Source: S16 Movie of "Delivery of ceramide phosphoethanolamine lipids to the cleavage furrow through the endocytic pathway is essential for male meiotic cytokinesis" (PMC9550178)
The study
The authors ask what the sphingolipid ceramide phosphoethanolamine (CPE) does in the Drosophila testis and how it is trafficked in spermatocytes, the germ cells that undergo meiosis. They open dissected testes, release the cysts of spermatocytes into culture medium and film them live by spinning disk confocal microscopy.

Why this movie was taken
It is one of a set comparing control spermatocytes with spermatocytes in which a Rab GTPase is altered. Here the animals are rab7 null mutants; Rab7 is a small GTPase that marks late endosomes. The cells were treated with PlyA2-mCherry, a purified mushroom-derived protein that binds CPE, fused to a red fluorescent protein. It is the only channel, shown in orange. The view is a single panel of a 3D stack inside a bounding box. There are 33 frames, about 2 min apart, covering about 64 min by the printed clock (h:min:s). Scale bar 10 µm.

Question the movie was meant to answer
In spermatocytes without Rab7, where is the CPE probe found, and does its distribution change over time as cells go through meiotic division?

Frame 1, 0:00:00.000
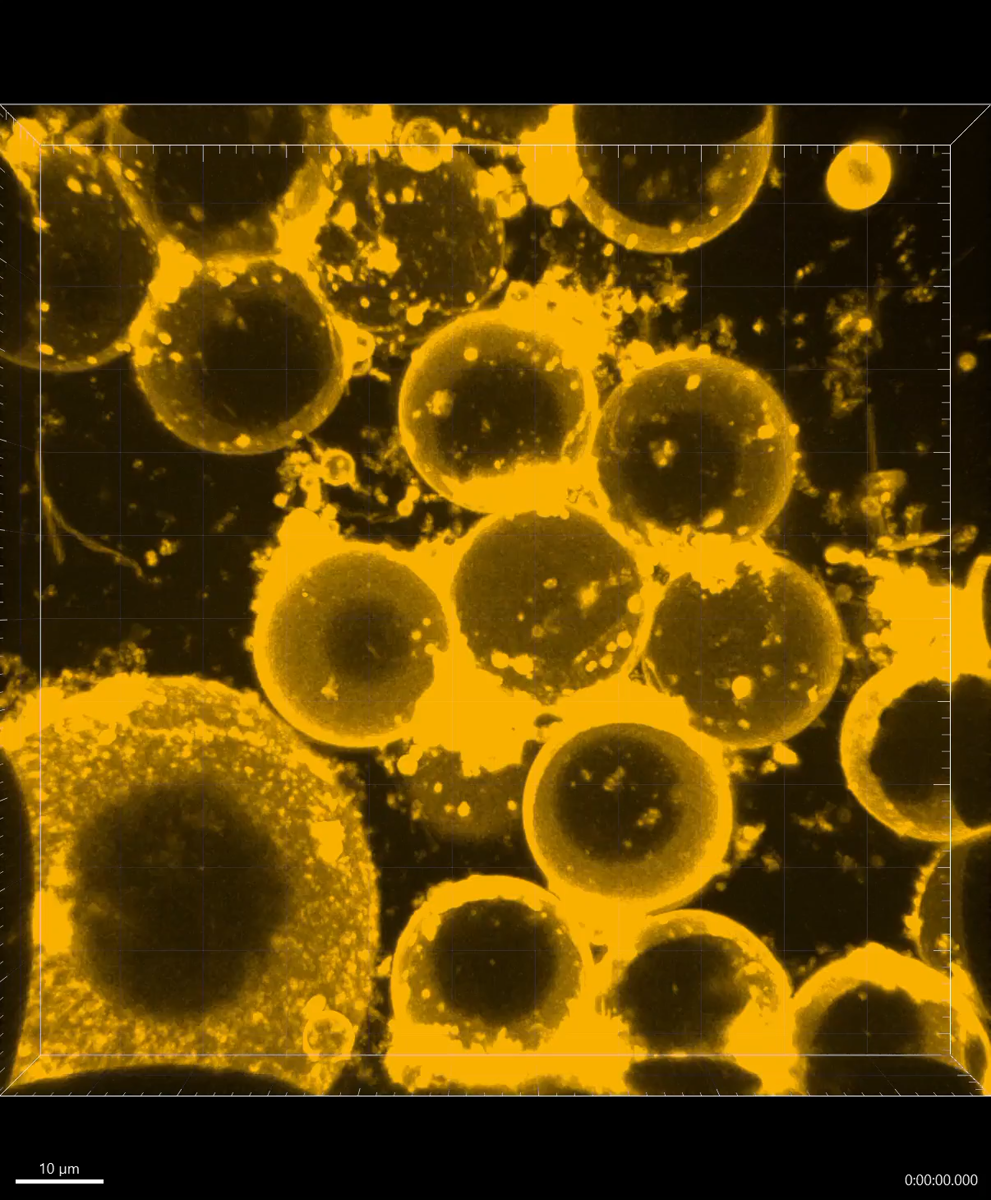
These are primary spermatocytes of the Drosophila testis, germ cells that grow in cysts of 16 joined by cytoplasmic bridges and then go through two meiotic divisions. Each division needs a cleavage furrow and a large supply of new surface membrane, part of which can come from endosomes. CPE is the fly's main counterpart of sphingomyelin. PlyA2-mCherry applied to living cells should reach CPE in the outer leaflet first and enter only if membrane is internalised. Rab7 normally drives maturation of early into late endosomes, so the null mutant tests whether that step shapes where CPE goes before and during division.

At the start, most of the cells, about 20–25 µm across, are round and unfurrowed, so none is visibly in cytokinesis. CPE probe is concentrated at their surfaces and contacts, where the saturated signal could hide finer structure. Their interiors are mostly dim, with scattered bright bodies up to 1–2 µm wide; in a rendered stack, some of these may lie on the surface. One much larger cell instead holds dense small puncta around a broad unlabelled region, possibly its nucleus. It is probably not a typical spermatocyte, perhaps a somatic or damaged cell. Its puncta may be internalised probe, although a granular surface label would look the same.

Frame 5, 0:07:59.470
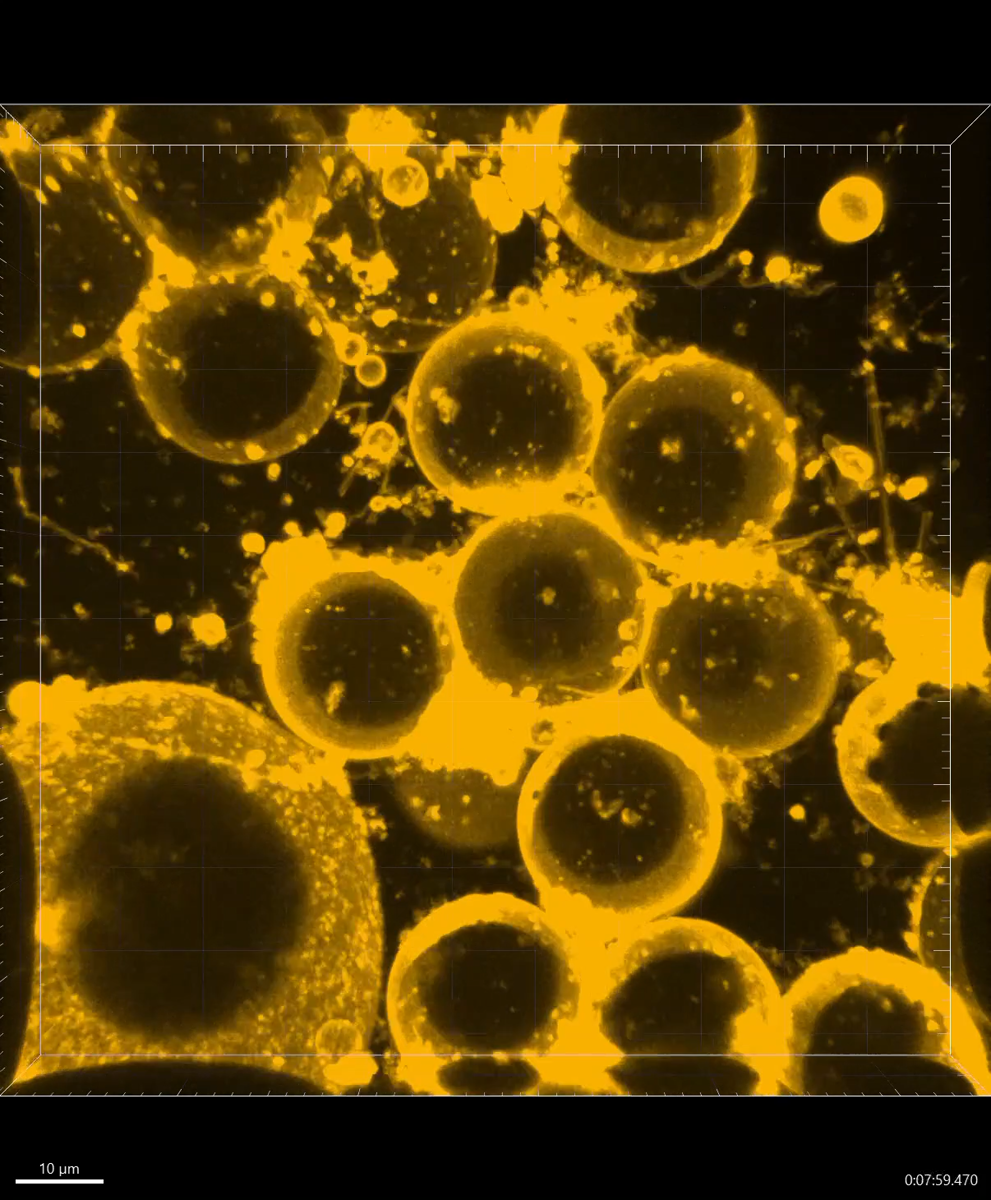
The spermatocytes hold a steady state over these eight minutes. All stay round, with no elongation or furrow, so none has entered cytokinesis, and CPE probe remains strongest at their surfaces and contacts. Their interiors show no progressive filling with probe, so if these mutant cells are internalising CPE, they are not doing so in bulk on this timescale.

The labelled bodies behave in two ways. Many at cell edges change position or number within two minutes, as expected of loosely attached vesicles or membrane fragments. Compact clusters in several cells instead keep their place throughout. They could be endosomes stalled without Rab7, but material on the cell's underside would look the same. Each central cell shows only about two to nine such bodies over its middle, against ten or more in a companion film of wild-type spermatocytes, whose surfaces also look weaker. That fits less CPE reaching endosomes without Rab7, although the two films were not displayed alike.

The unlabelled centre widens in several spermatocytes and in the large cell. Because unrelated cells change together, a small focal shift of the stack is likelier than CPE loss or nuclear growth.

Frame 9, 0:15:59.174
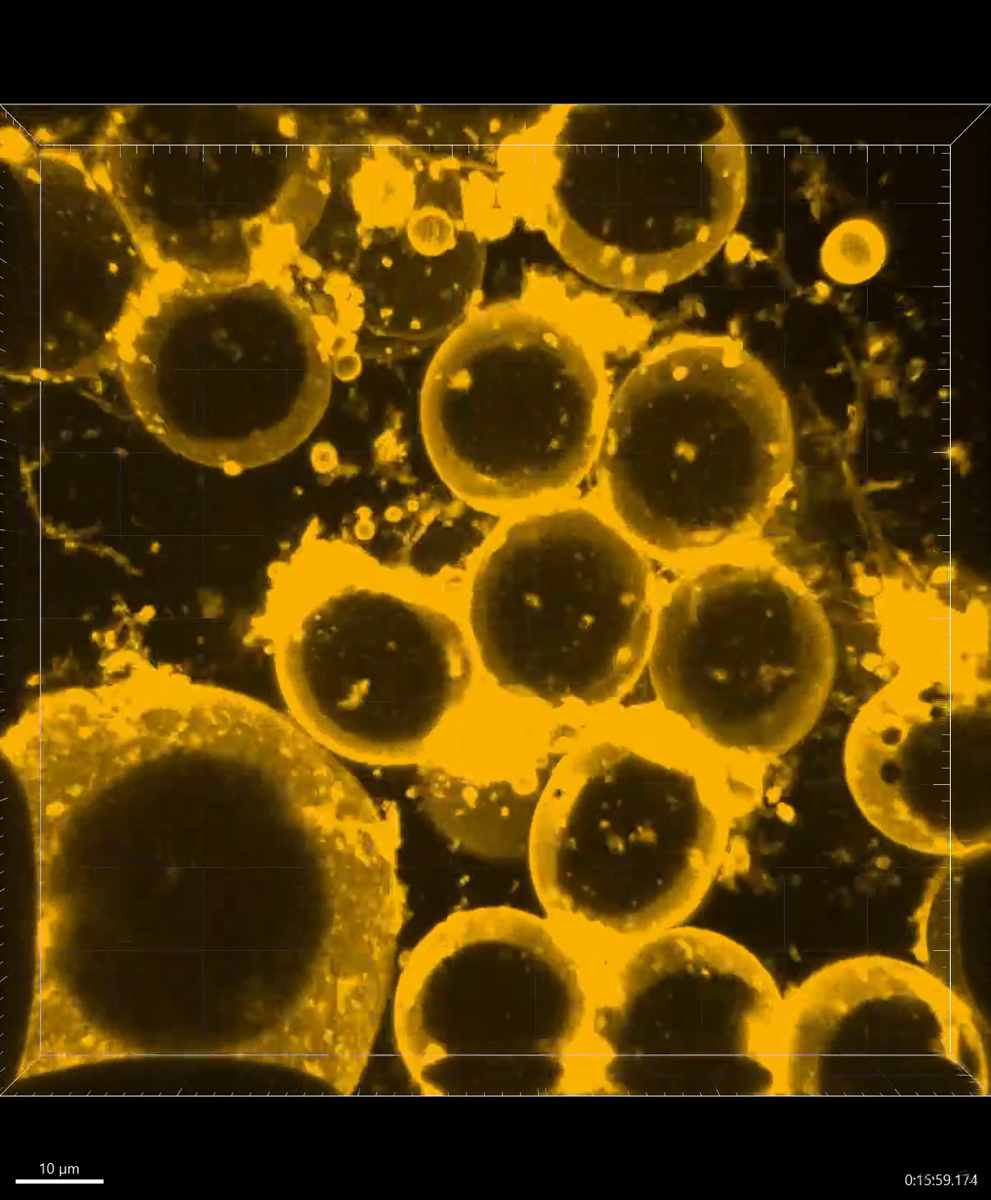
The spermatocytes are still not in cytokinesis at 16 minutes. One cell low in the central group is slightly oval, but it has no furrow, and pressure from its neighbours would explain that as well as early division. CPE probe remains at surfaces and contacts, and the interiors do not fill.

Compact clusters persist in several cells. In the left cell of the central group, the cluster moves about 2 µm along with the cell, so it belongs to the cell. It could still sit on the underside membrane and not in an endosome.

Fine puncta thin out in the uppermost cell of that group, and the large cell's puncta look fewer and coarser. Membrane bodies may be merging or detaching, but blurring in the later frames could also hide small ones. Round unlabelled spots about 2 µm wide now stand clear within the label of the cell at the far edge. Spermatogonial divisions leave ring canals 1–2 µm wide joining cyst mates [PMC8870657], so these could be older ring canals seen face-on; vacuoles or gaps in surface label would look alike.

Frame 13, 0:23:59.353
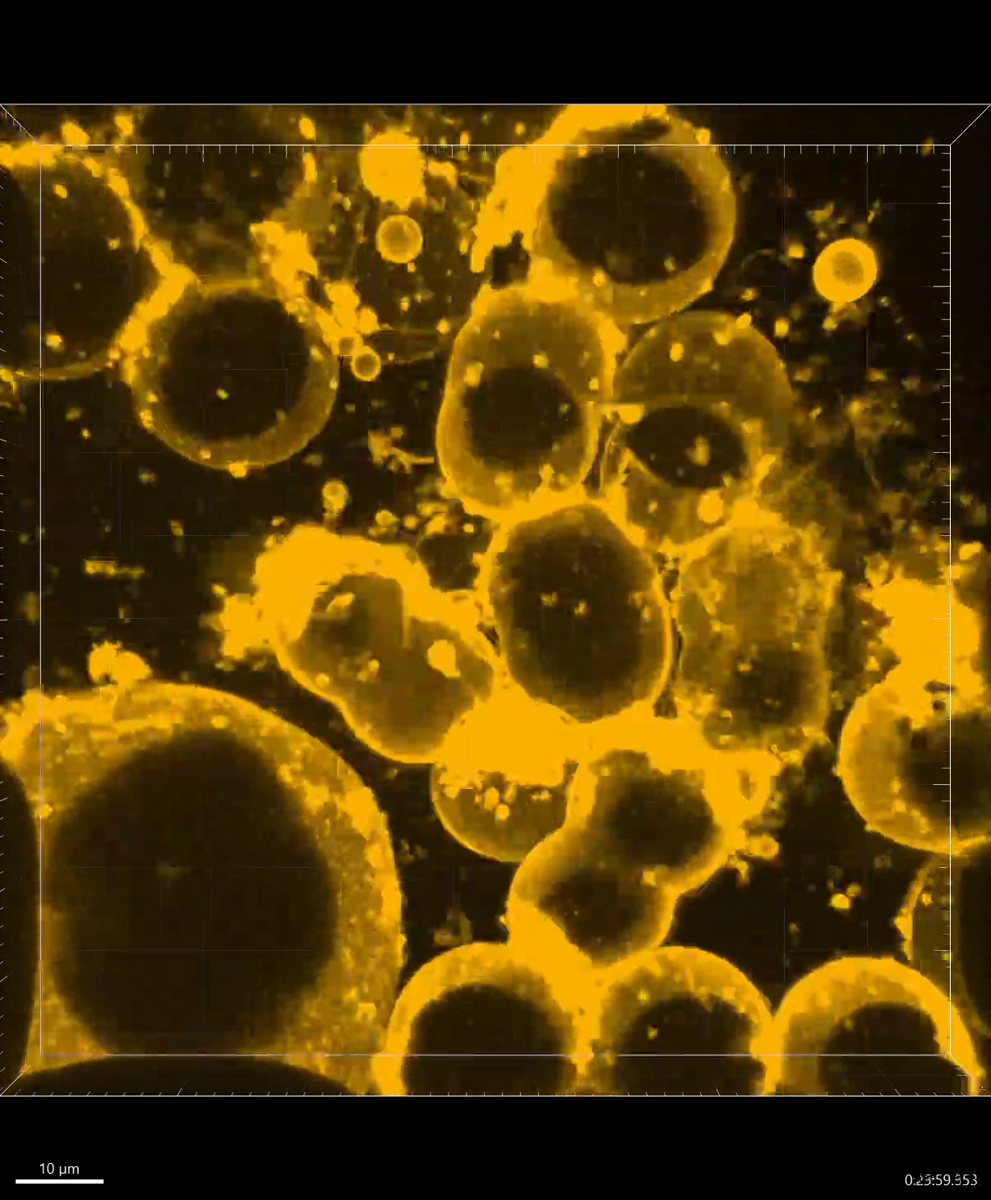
Cells of the central group enter cytokinesis, close together in time, as expected of a cyst sharing cytoplasm through bridges. The low cell leads: it elongates by 18 minutes, gains a waist by 20 and is two-lobed by 24, though still broadly joined, so its slight oval at 16 minutes was probably early division. The left cell now has a waist, the upper and right cells are elongated with shallow ones, and the middle cell is lengthening. The upper-right cell divides on a tilted axis: between its two overlapping lobes lies an unlabelled, lens-shaped opening about 13 µm wide, probably the mouth of its furrow seen obliquely. Spindle elongation and an actomyosin ring probably drive these changes, so loss of Rab7 does not prevent furrow initiation. The large cell and lower row stay unfurrowed.

CPE probe follows the changing surface without obvious furrow enrichment. Clusters in the lead cell fade from view, leaving a small body by its cleft, while a rounded body brightens in the right-hand lobe of the left cell; either could be endosomal or surface-attached. The broader haze in several dividing cells may be surface label brought into view as they change shape, so it does not establish uptake.

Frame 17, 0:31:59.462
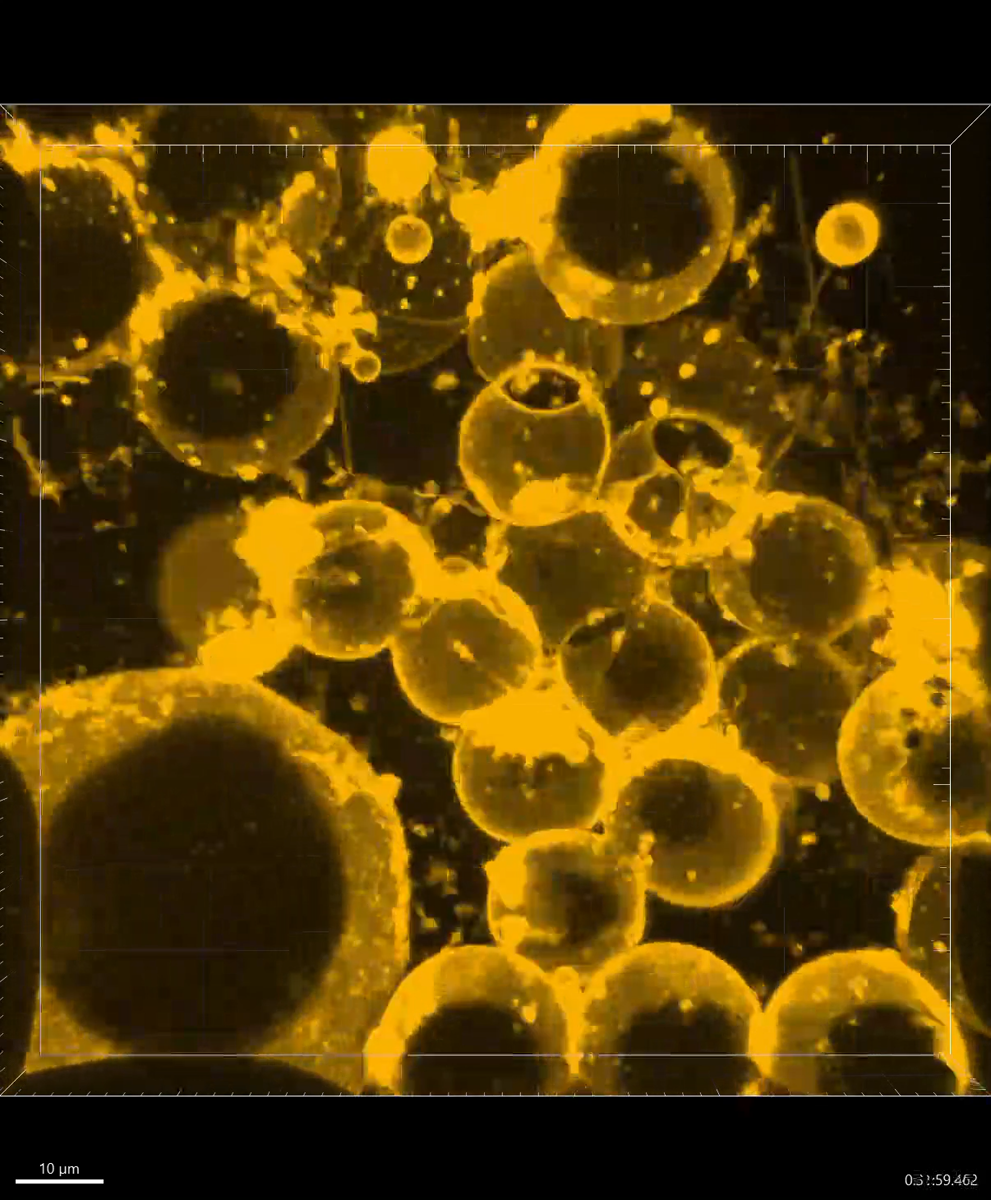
The central spermatocytes carry their furrows most of the way in, so losing Rab7 does not visibly block ingression. Waists deepen in the lead, left, right and upper cells by 28 minutes; the middle cell, last to start, gains its waist at 26–28 minutes and is two-lobed by 30. The upper and upper-right cells divide on a tilted axis, and the lens-shaped opening between their lobes is best read as the furrow mouth seen obliquely. It gains a bright rim and narrows from about 12–13 µm at 26 minutes to 8–9 µm at 32, keeping pace with the neck of the right cell, seen side-on, at about 9 µm. Ingression is therefore still unfinished in these cells. The rounded lobes are about 17 µm across, fitting a probable first meiotic division. Splitting one sphere into two equal ones at constant volume needs about a quarter more surface, which reserves or membrane delivery must supply.

CPE probe outlines the new lobes and furrow rims. Interiors look hazier while undivided neighbours keep dim centres, but shorter cells bring more top and bottom surface into view, so uptake remains unproven. The rounded body in the left pair persists to 30 minutes, then only a thin streak remains. A dim round cell also emerges at 30 minutes from behind the label mass beside that pair; its origin was not seen.

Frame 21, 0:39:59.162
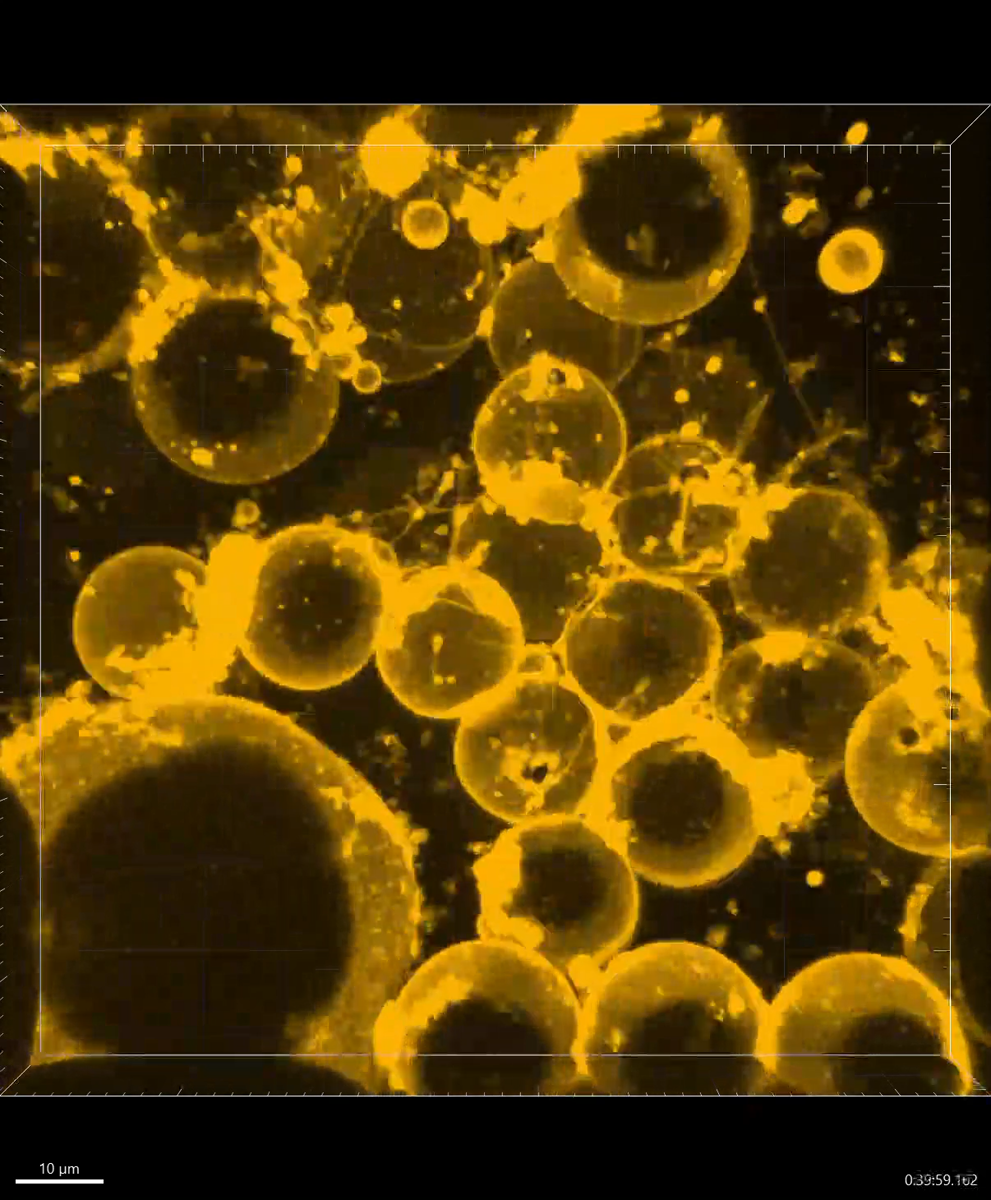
The tilted furrows finish closing, so cytokinesis reaches its end in the mutant cells. In the upper and upper-right pairs, the rimmed openings between daughters narrow from about 8–9 µm at 32 minutes to about 2 µm and 4 µm at 40. Rotation could add to this, but the steady narrowing of a bright rim is what an ingressing furrow seen obliquely should show. In fly male germ cells furrows stop at ring canals 1–2 µm wide and abscission does not follow [PMC8870657]. The daughters stay round, about 17 µm across, and none elongates or furrows again. In controls, meiosis II follows an interkinesis of about 54 minutes [PMC5957430], so these cells are probably early in that pause.

By 38 minutes a low central daughter shows bright bodies ringing an unlabelled hole that narrows from about 2.7 to 2.2 µm. It may be a nearly closed furrow facing the viewer, though a vacuole or label gap is possible. The dim cell beside the left pair shifts outward while label still spans the gap. The large cell and lower row remain undivided.

CPE probe stays mainly at surfaces and contacts. The streak in the left pair persists, turns and becomes beaded, about 5 µm long, so it is cell-associated, perhaps tubular endosomal membrane or a surface fold.

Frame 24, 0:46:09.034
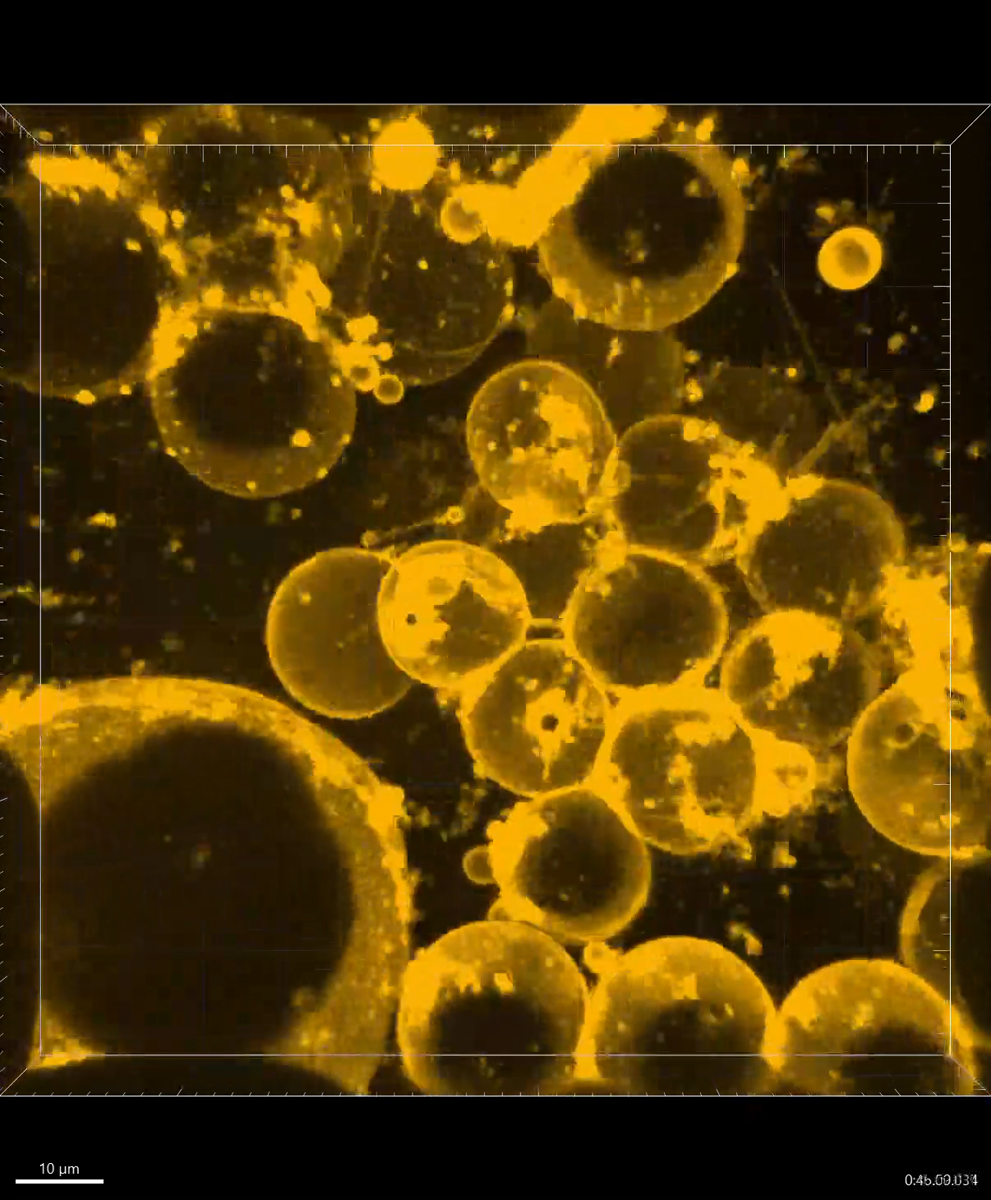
The daughters remain between divisions, rounded and without new furrows, while their group loosens and rearranges. The dim cell beside the left pair fades by 42 minutes and is gone by 44, together with most of the label mass next to it. It probably drifted out of the imaged volume with that material; it was never seen to arise from the left pair, so its loss does not show a failed bridge. The two daughters of the left pair stay together, one now partly overlapped by the other.

CPE probe forms large, sharp-edged patches across the faces of several daughters. In the left pair, the patch appears where label had lined the contact between them, so rotation probably brought surface membrane into view, and it may hide the streak. This weakens uptake as an explanation. Within that patch is a round unlabelled spot about 1 µm wide, first seen beside the sister. The low daughter's ringed hole settles to about 1.8 µm. Both fall in the 1–2 µm range of ring canals [PMC8870657], so they are good candidates for bridges seen face-on, though vacuoles or label gaps are not excluded.

The lowest daughter gains a rounded body about 4 µm wide at its edge, with a smaller one beginning nearby; these are blebs or attached vesicles. A short, parallel-walled link now spans two central daughters, possibly a bridge or stretched membrane.

